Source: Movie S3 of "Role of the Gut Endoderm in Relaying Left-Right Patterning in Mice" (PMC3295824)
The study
The authors compare wild-type mouse embryos with embryos lacking Sox17, a transcription factor needed for endoderm formation. They ask how left-right asymmetry is set up, from the node (the midline structure where left-right symmetry is first broken) to the lateral plate.

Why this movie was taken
It is part of a check of the node in the mutants. Living late head-fold stage embryos (E8.0) in culture were filmed by high-speed, high-contrast DIC, so there is no fluorescent marker; grey relief shows surface contours. Left column: wild-type (WT); right column: Sox17 -/-. Upper panels: node region; lower panels: higher magnification of a small area. The opening frame carries the genotype labels, the word "node" and a dashed line in each upper panel; the paper does not explain the line. In every panel anterior is at the bottom, posterior at the top, left on the left and right on the right. Frame interval and scale are not given.

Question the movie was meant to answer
Are moving cilia visible on the node in each genotype, and if so, how do they move and does the motion differ?

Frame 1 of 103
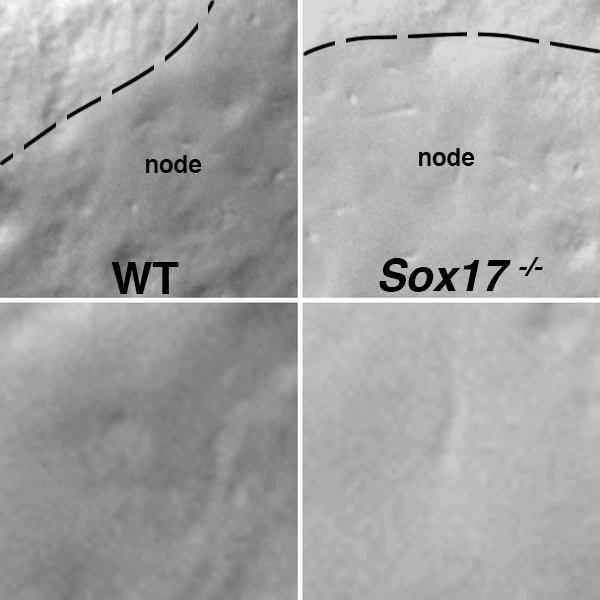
The node is a shallow pit at the embryo's midline. In wild-type mouse embryos, other work shows that most pit cells carry a single motile cilium. Dynein motors spin each cilium roughly ten times a second, clockwise viewed from the ventral side. Because the cilia tilt toward the posterior, they sweep fluid effectively leftward, while the return stroke passes close to the cell surface and moves little. Crown cells at the rim sense this flow and bias Nodal signalling, which then reaches the left lateral plate. Sox17 acts in the endoderm that normally surrounds the node, so the movie asks whether the mutant node still has working cilia or whether any laterality fault must lie downstream.

Both genotypes have a node-region surface here. The dashed line probably follows the node's posterior margin, since in the wild type it separates brighter, rougher tissue from the darker node surface. The mutant surface looks smoother, though focus and lighting could explain that. Thin relief lines, including a straight rod near the mutant's margin and a faint curved ridge in its magnified area, could be cilia or cell borders. The wild-type magnified area has a similarly ambiguous curved ridge. One still cannot show beating, so motility remains untested in both embryos.

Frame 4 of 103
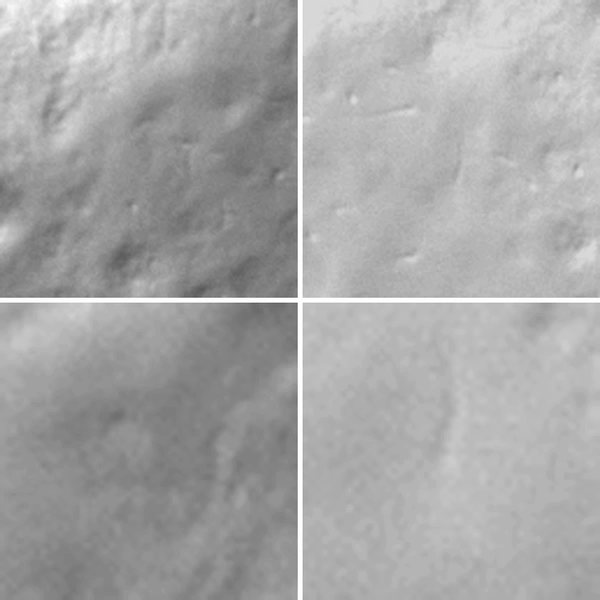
Neither node shows movement over this interval. The relief lines keep their positions and angles in both genotypes, and even the fine grain of the magnified areas is identical, so this is one still held while the labels were shown. The stillness therefore says nothing about whether dynein is driving the cilia in either embryo.

With the labels gone, more of each surface is exposed. The mutant node carries a short, sharp rod toward its anterior side and a thin curved line near the centre of the pit. A similar ridge lies in its magnified area, but nothing yet shows that the two are the same structure. The wild-type node has a small rod-like feature and a few dots mid-pit. Cilia lying in the focal plane would look like rods and those seen end-on like dots, so both surfaces could be ciliated, but cell borders or debris could look the same. Only a line that swings or circles while its neighbours stay fixed would settle it.

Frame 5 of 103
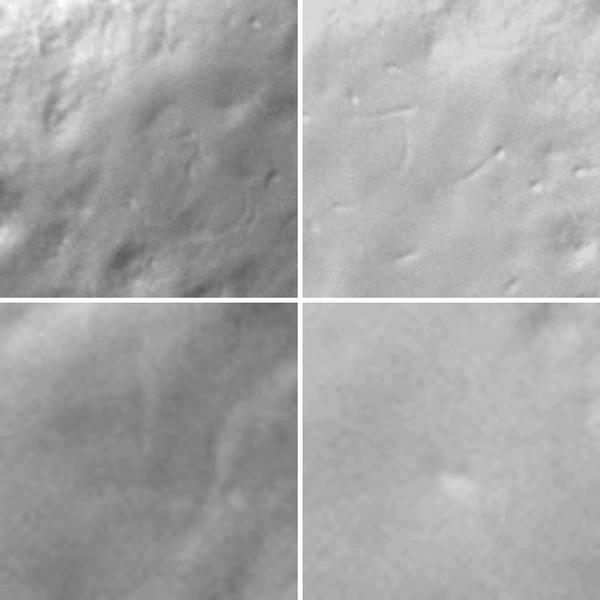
Cilia on both nodes now appear to be moving, with the clearest evidence in the mutant. Near the centre of its pit, the thin curved line has gone and a long oblique rod with a bright end has appeared, while a separate curved line shows nearby. The rods near the margin and toward the anterior barely change, so the embryo has not simply drifted. In the magnified area the ridge gives way to a compact bright spot, as expected if a cilium swings from lying in the focal plane to nearly end-on. That spot does not match the new central rod, so the two views have to be read as separate cilia.

The wild-type node changes more faintly: a thin arc appears in the pit, and in the magnified area a small arched mark gives way to a faint line. The larger curved ridge beside it stays put and is probably a cell contour. Dynein-driven beating is the likely cause, so loss of Sox17 has probably not abolished motility, but one step cannot give direction or rate.

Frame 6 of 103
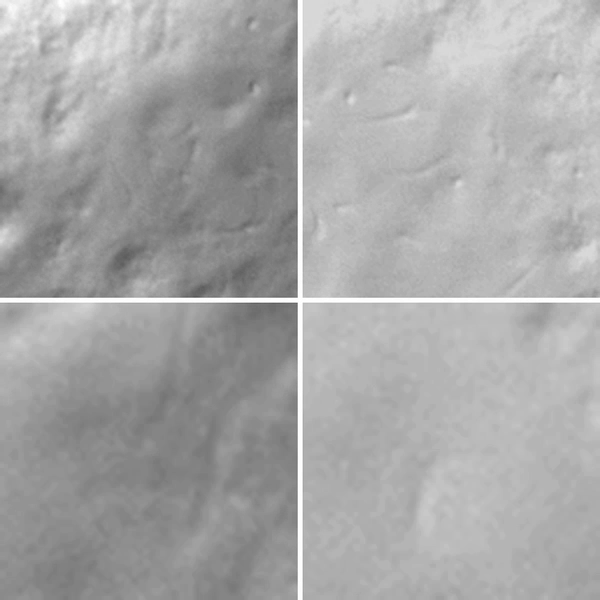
Cilia on both nodes keep changing pose, strengthening the case for active beating with or without Sox17. In the magnified mutant area, the compact spot gives way to a curved line running anteriorly from just left of it. Having gone from ridge to spot and back to line, this cilium is probably alternating between lying in focus and standing nearly end-on, as rotation would produce, though a back-and-forth swing is not excluded.

Across the mutant pit, the long oblique rod is replaced by a curved line and a separate bright dot. The anterior rod almost disappears, so I was wrong to treat it as a fixed landmark; it is probably a cilium too. The rod near the margin only bends slightly.

The wild-type node now moves clearly as well: its thin arc becomes a flatter line, and a dot appears toward the posterior right. The faint magnified line is replaced by an oblique one farther right, beside the unmoved contour. Poses this far apart leave direction and rate open.

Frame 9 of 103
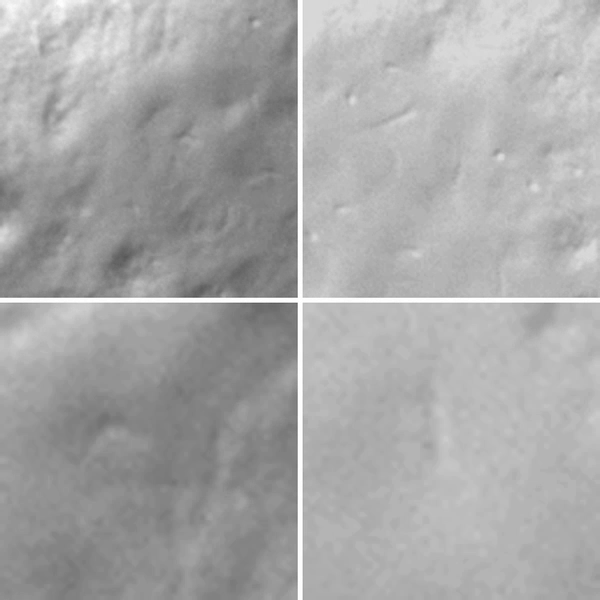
Cilia in both genotypes now look as though they rotate rather than wag. The magnified mutant cilium shows this best: it points anteriorly, swings through anterior-left to left, then lies toward the posterior, apparently around a fixed base. That is a clockwise sweep in this view, and it weakens the back-and-forth swing I had left open.

The wild-type cilium fits the same direction less securely, from a posterior-pointing line to a short rightward one, a compact bright spot, then an arc to the left. The spot may be the cilium seen nearly end-on while it crosses its anterior side, as a posteriorly tilted axis would predict, but one pass is thin evidence. Each step is large, so sparse sampling could still mislead about direction, and beat rate is unknown.

Dynein-driven rotation therefore probably survives loss of Sox17. In the wider mutant pit, mid-pit lines and dots keep changing, while the rod near the margin barely shifts, so it may be an immotile cilium or not a cilium.

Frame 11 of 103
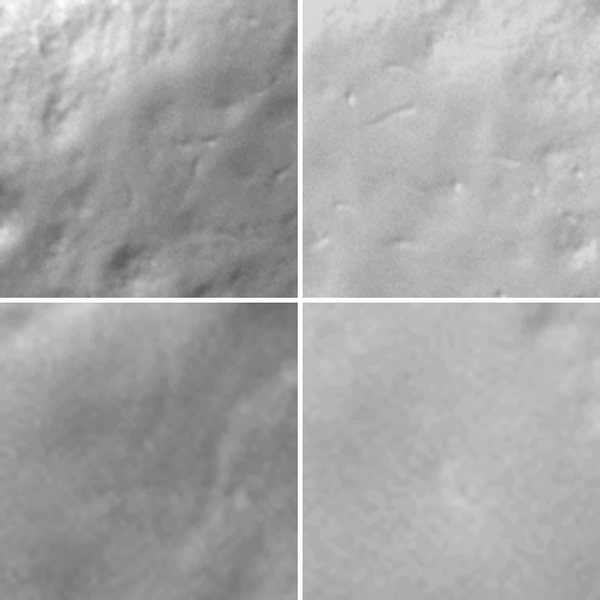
The mutant cilium in the magnified area probably completes most of a clockwise turn here, strengthening the case that rotation persists without Sox17. From its posterior-pointing pose it swings to posterior-right, as a sharp oblique rod, then becomes a faint short curve near the same base. The posterior-to-right swing is what a return stroke close to the surface would look like. The faint curve may be the cilium rising out of focus as it turns toward its leftward effective stroke, although the clear anterior-pointing line seen earlier argues that its tilt is modest or variable. If no turns are missed between frames, one cycle takes about five or six frames, a rate I cannot convert to hertz.

The wild-type magnified cilium moves on from its leftward arc to a faint posterior-pointing line, which then leans slightly to the right. Left to posterior to the right is again clockwise, so both genotypes now appear to turn the same way, although the wild-type poses are faint. Separate lines and dots in both pits still change pose at every step, so motility is not confined to one cilium in either genotype. The mutant's marginal rod again only bends slightly.

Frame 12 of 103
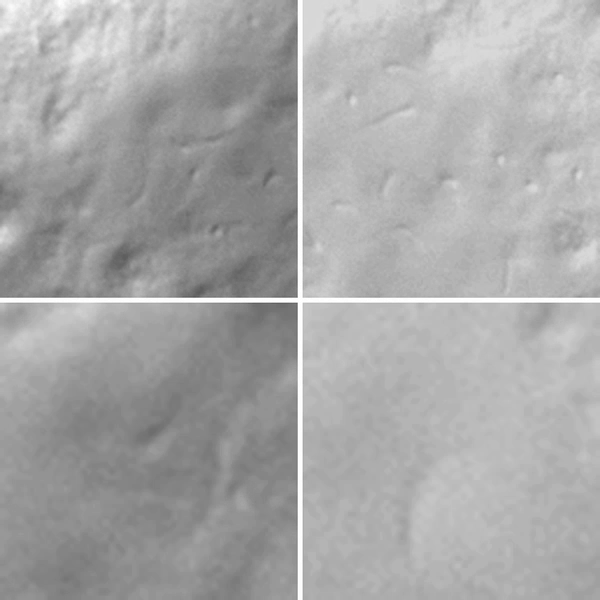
The mutant cilium in the magnified area has probably closed one full clockwise turn. The short, faint curve lengthens into an arc bowing left and running anteriorly from near the same base, close to the pose of six frames ago, so my cycle estimate narrows to about six frames if no turns were missed. Its length in focus here fits a modest posterior tilt, since a strongly tilted cilium would stand more upright on its anterior side.

The wild-type cilium becomes a short, sharp oblique line on the right of its base, beside the unmoved contour. It has thus gone from left through posterior to the right, which extends its clockwise sweep over most of a turn and makes the direction more secure.

Across both pits, lines become dots and dots become lines in different poses, so neighbours are probably not beating in step, with or without Sox17. One wild-type mid-pit rod changes little, as does the mutant's marginal rod, so near-stationary rods may not be specific to the mutant.

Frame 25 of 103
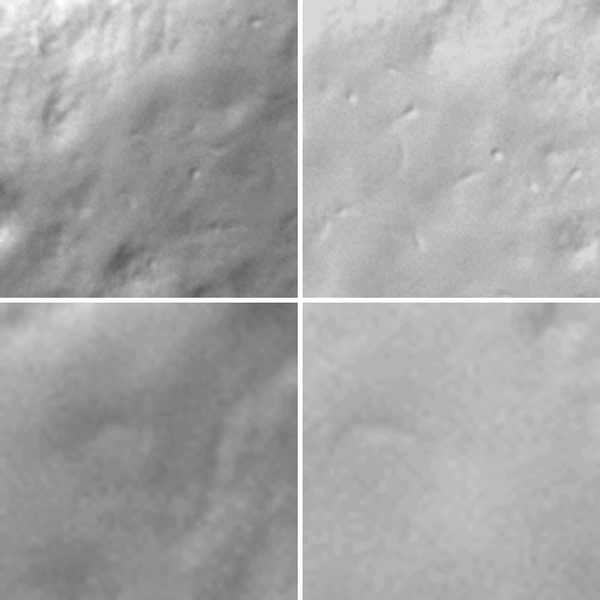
Cilia on both nodes are still beating after several cycles, and the two genotypes now look alike in how they do it. The magnified mutant cilium points posteriorly, swings to posterior-right as an oblique rod, collapses to a bright spot, then extends anterior-left and on to the left: again clockwise, with a full circuit of between five and six frames. Because the spot falls between the right and anterior-left poses, the cilium probably stands nearly upright there and lies down on its posterior side, which supports the tilt that gives an effective leftward stroke. DIC contrast is weakest for a cilium pointing anterior-right or posterior-left, so part of this shortening may be optical.

The wild-type cilium passes from spot to anterior-left line to leftward arc, returning to that arc after about five frames, so its clockwise rotation is firmer. Undersampling could still mislead about direction and period.

The wild-type mid-pit rod I called nearly stationary does change pose and is probably motile; the mutant's marginal rod still only bends. Dynein-driven rotation thus appears preserved without Sox17, although flow itself is not shown.

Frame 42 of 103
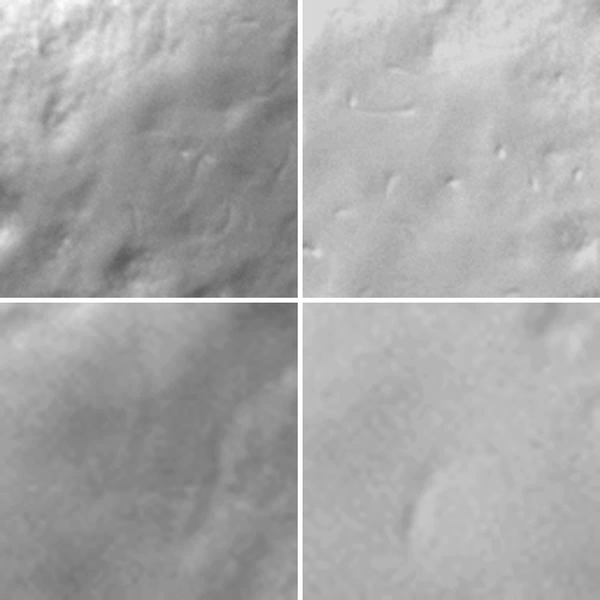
Cilia on both nodes keep beating with no visible loss of activity, while the underlying surface contours barely shift, so motility without Sox17 is sustained rather than a brief residue. The magnified mutant cilium again sweeps clockwise, from anterior-left to left, fades when it should cross posterior-left, returns as a sharp posterior-right rod, shrinks to a spot, then reappears as the anterior arc. That places its cycle slightly above five frames, if no turns are missed. The spot again precedes the anterior-left sweep, which fits a posterior tilt. The fading need not mean that the cilium dips out of focus, because posterior-left lies along the direction in which DIC gives a thin rod least contrast.

The wild-type cilium also passes from spot to anterior-left line before fading, so the order matches.

Not all mutant cilia behave alike. The rod near the posterior-left margin of the pit has lengthened toward the left and barely moves over the last three frames, while its neighbours take a new pose each time. It is flexible enough to bend, but it does not circle, so it is slow, hindered or without a working motor.

Comparable motion does not prove comparable flow, but it makes lost ciliary motility an unlikely cause of any laterality fault.

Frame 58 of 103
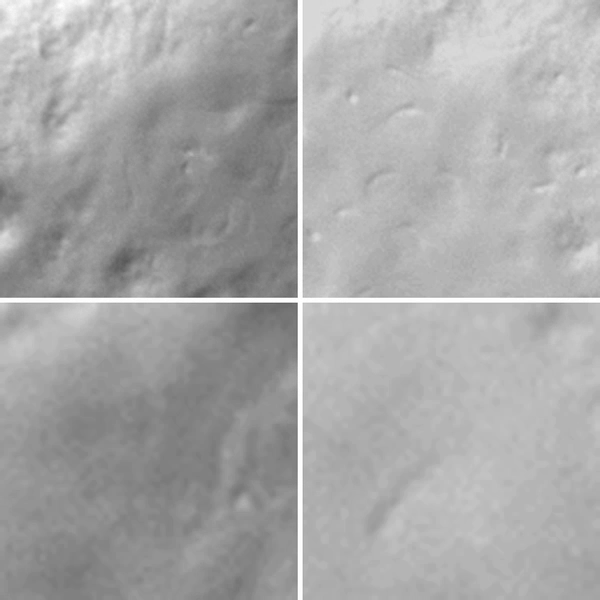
Cilia on both nodes are still rotating, with no sign of slowing, so the dynein machinery remains active without Sox17. The magnified mutant cilium goes from an anterior arc to left, posterior and posterior-right, shrinks to a spot, then reappears anterior-left, clockwise again. It ends slightly beyond its starting pose after five frames, so this turn took a little less than five frames, where the last took a little more; the cycle varies somewhat. Its posterior pose is clear this time, so on that side the cilium is not always hidden. The spot again falls between right and anterior-left, so the tilt inference holds.

The wild-type cilium passes from a posterior-right curve through a spot to a leftward arc, the same order. A line and then a bright dot flick up beside the contour and are probably a second cilium there.

The rod near the mutant's posterior-left margin has reversed its curvature since the last note, from a sagging line to an arch, but it changes little from frame to frame and still extends only from left to anterior-left. Bending alone does not show that it has an active motor, because flow from its beating neighbours could flex it. Most neighbours still beat, and flow itself remains untested.

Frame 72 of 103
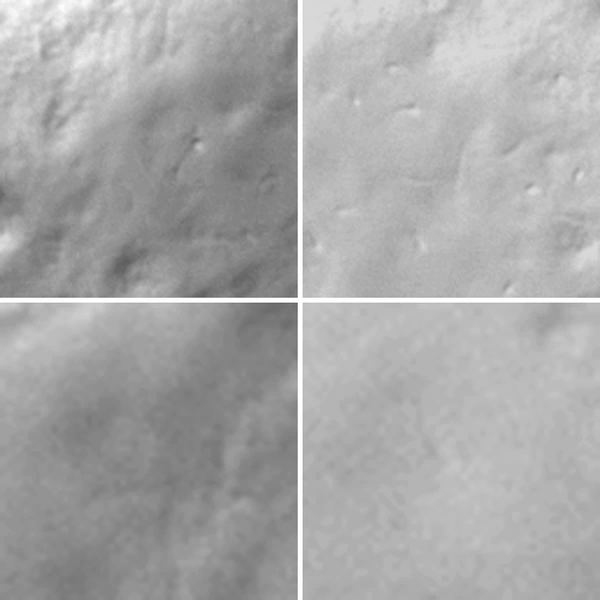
Rotation persists on both nodes with no visible decline, so cilia without Sox17 still seem to have a working, powered axoneme. The magnified mutant cilium runs from posterior-right to a bright spot, then anterior-left, left, and finally a faint, short pose near posterior, clockwise as before. It crosses from posterior-right to anterior-left within two frames but lingers anterior-left for two more, so its angular progress looks uneven, though sparse sampling could contribute. Its long anterior-left and left poses suggest that its axis leans partly leftward, so I should not have described the tilt as simply posterior.

The wild-type cilium follows a matching order, from posterior to posterior-right, through a spot, to a faint leftward line. A second thin line comes and goes along the contour beside it, out of step with the first, which supports a second motile cilium there.

The rod near the mutant's posterior-left margin still makes only small changes in curvature and length. Restricted beating, or a passive cilium bent by its neighbours' flow, would both look like this. Similar rotation is now well supported, but fluid flow remains unmeasured.

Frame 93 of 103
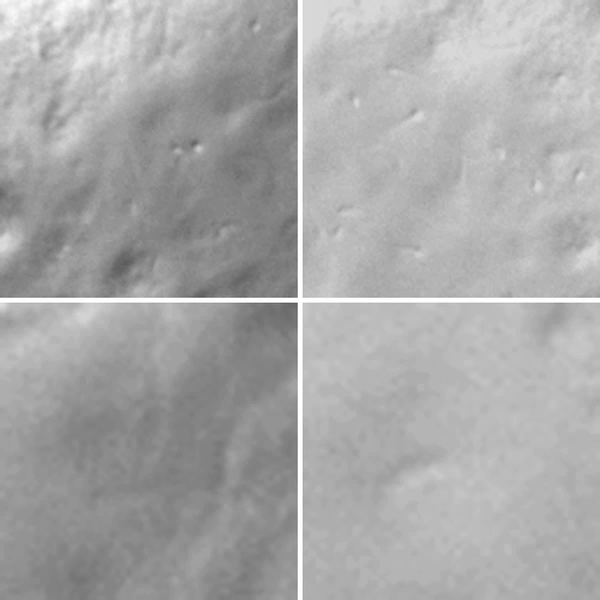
Node cilia in both genotypes keep up the same clockwise rotation to nearly the end of the movie, so motility without Sox17 is sustained. The magnified mutant cilium lies left, fades where it should cross posterior-left, where DIC contrast is weakest, reappears as a posterior-right rod, fades again, then returns as an anterior arc and an anterior-left line. After five frames it is just short of its starting pose, so its apparent cycle again slightly exceeds five, if no turns are missed. This time the right-to-anterior passage is faint rather than a sharp spot, probably from sampling another phase or height.

The wild-type cilium matches that order, from posterior-right through a bright spot to a short leftward arc, then a faint pose near posterior.

The rod near the mutant's posterior-left margin goes from an arch to a straighter anterior-left line. It plainly flexes, but it still does not swing round to posterior or right, so active but restricted beating cannot be told from passive bending in the flow of its neighbours. Similar rotation makes a motor failure unlikely in the node as a whole, but flow strength, crown-cell sensing and signal transfer to the lateral plate are untested here.

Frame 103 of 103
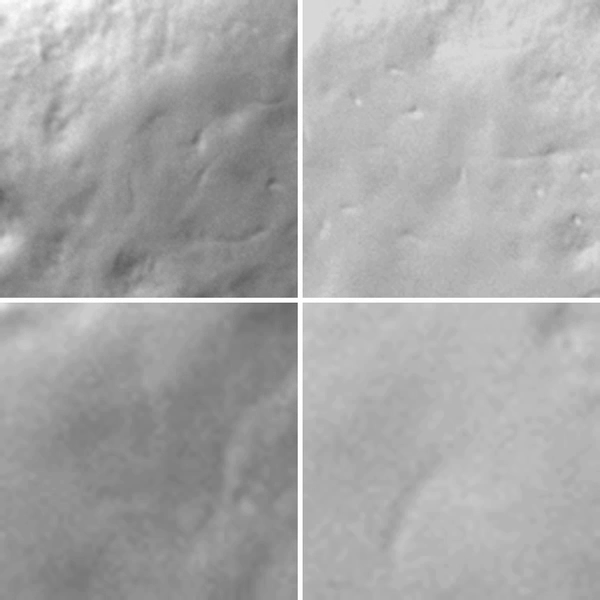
Node cilia in both genotypes are still turning clockwise as the movie ends. With anterior at the bottom and left on the left, the node is seen from its ventral side, so this is the direction known for leftward flow in normal embryos [PMC3866868]. The magnified mutant cilium goes from an anterior-left arc to left, posterior and a sharp posterior-right rod, nearly vanishes, then returns as an arc just short of its starting pose after five frames. The wild-type cilium follows the same order, through posterior-right, spot and leftward arch, before fading.

The rod near the mutant's posterior-left margin holds an arch for about five frames, then shows as a short rod. A fast cilium that looked slow through sampling would need a beat about five times quicker than its neighbours, and would still drift round the full circle; this one never leaves the left to anterior-left side. It is more likely hindered, or an immotile cilium bent by the surrounding flow. In other work, most crown cells around the pit carry immotile cilia [PMC3866868], and its place near the margin would suit that, though its cell type is not visible.

Loss of Sox17 therefore leaves ciliary rotation qualitatively normal here. A laterality fault would more likely lie in flow sensing or signal transfer, though flow itself is not filmed here.

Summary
Each motile cilium on the node is a small dynein-driven rotor. In normal mouse embryos, clockwise rotation about a posteriorly tilted axis drives leftward flow [PMC3866868], which rim cells sense before Nodal signalling is biased to the left. Times here are frame numbers, because the frame interval is unknown.

Frames 1-4 are a held still. From frame 5, cilia on both nodes change pose at almost every step while the surface contours drift only slightly. By frames 9-12, the magnified mutant cilium had swept anterior, left, posterior, right and back to anterior, clockwise in this ventral view, and the wild-type cilium had made most of the same turn. Both repeated that order to frame 103. One turn takes about 5.5 frames in the mutant cilium and 5.2 in the wild-type one if none were missed, and neither slowed visibly. Each magnified recording has one break in phase (mutant at frame 26, wild type at 84), probably a gap in filming rather than a change in beat.

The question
The movie answers this largely. Moving cilia are clearly visible in both genotypes (frames 5-12, and still at 103). Rotation is well supported in the magnified cilium of each (mutant frames 6-12, 53-58, 98-103; wild type 9-12, 53-56, 100-103). In the wider pits, most cilia that can be followed also turn clockwise, with apparent turns of roughly 3 to 7 frames in both genotypes; a few crowded wild-type ones are unclear. With no consistent difference in kind, Sox17 is probably not required for ciliary rotation. Frequency in hertz, ciliated-cell number and small differences in tilt cannot be compared from one embryo each with unknown timing. Undersampling could in principle reverse the apparent direction. The study's companion bead movie of slightly older embryos (E8.25) makes that unlikely, because beads drift toward the embryo's left in wild type and mutant alike. Any laterality fault is therefore more likely to lie in sensing or signal transfer, which are not shown here.

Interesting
One mutant cilium-like rod near the posterior-left margin does not rotate: it is a rod at frames 1-12, a long sagging line at 42-45, an arch at 58 and a short spot at 103. It flexes by only a few degrees per frame and stays between left and anterior-left, while the magnified cilia turn about 65 degrees per frame. Aliasing is unlikely, so it is either hindered or immotile and bent by its neighbours' flow, perhaps like the immotile crown-cell cilia known from other work. A crown-cell marker, or stopping the neighbours, would separate these.

The magnified mutant cilium looks short between its right and anterior-left poses and long at anterior-left and left. Its axis may lean posteriorly and partly leftward, which would affect how much flow it drives. My confidence is moderate to low, because DIC hides thin rods pointing anterior-right or posterior-left. Tracking tip and base in many cilia of both genotypes, with basal-body position, would test it.

Neighbouring cilia in both nodes show different poses together (frames 12 and 58) and appear to turn at different rates, so they are probably not in step. Widely spaced rotors may couple weakly through the fluid. I am fairly confident about the poses, less about coupling. Phase analysis at higher speed, with altered medium viscosity, would test it.

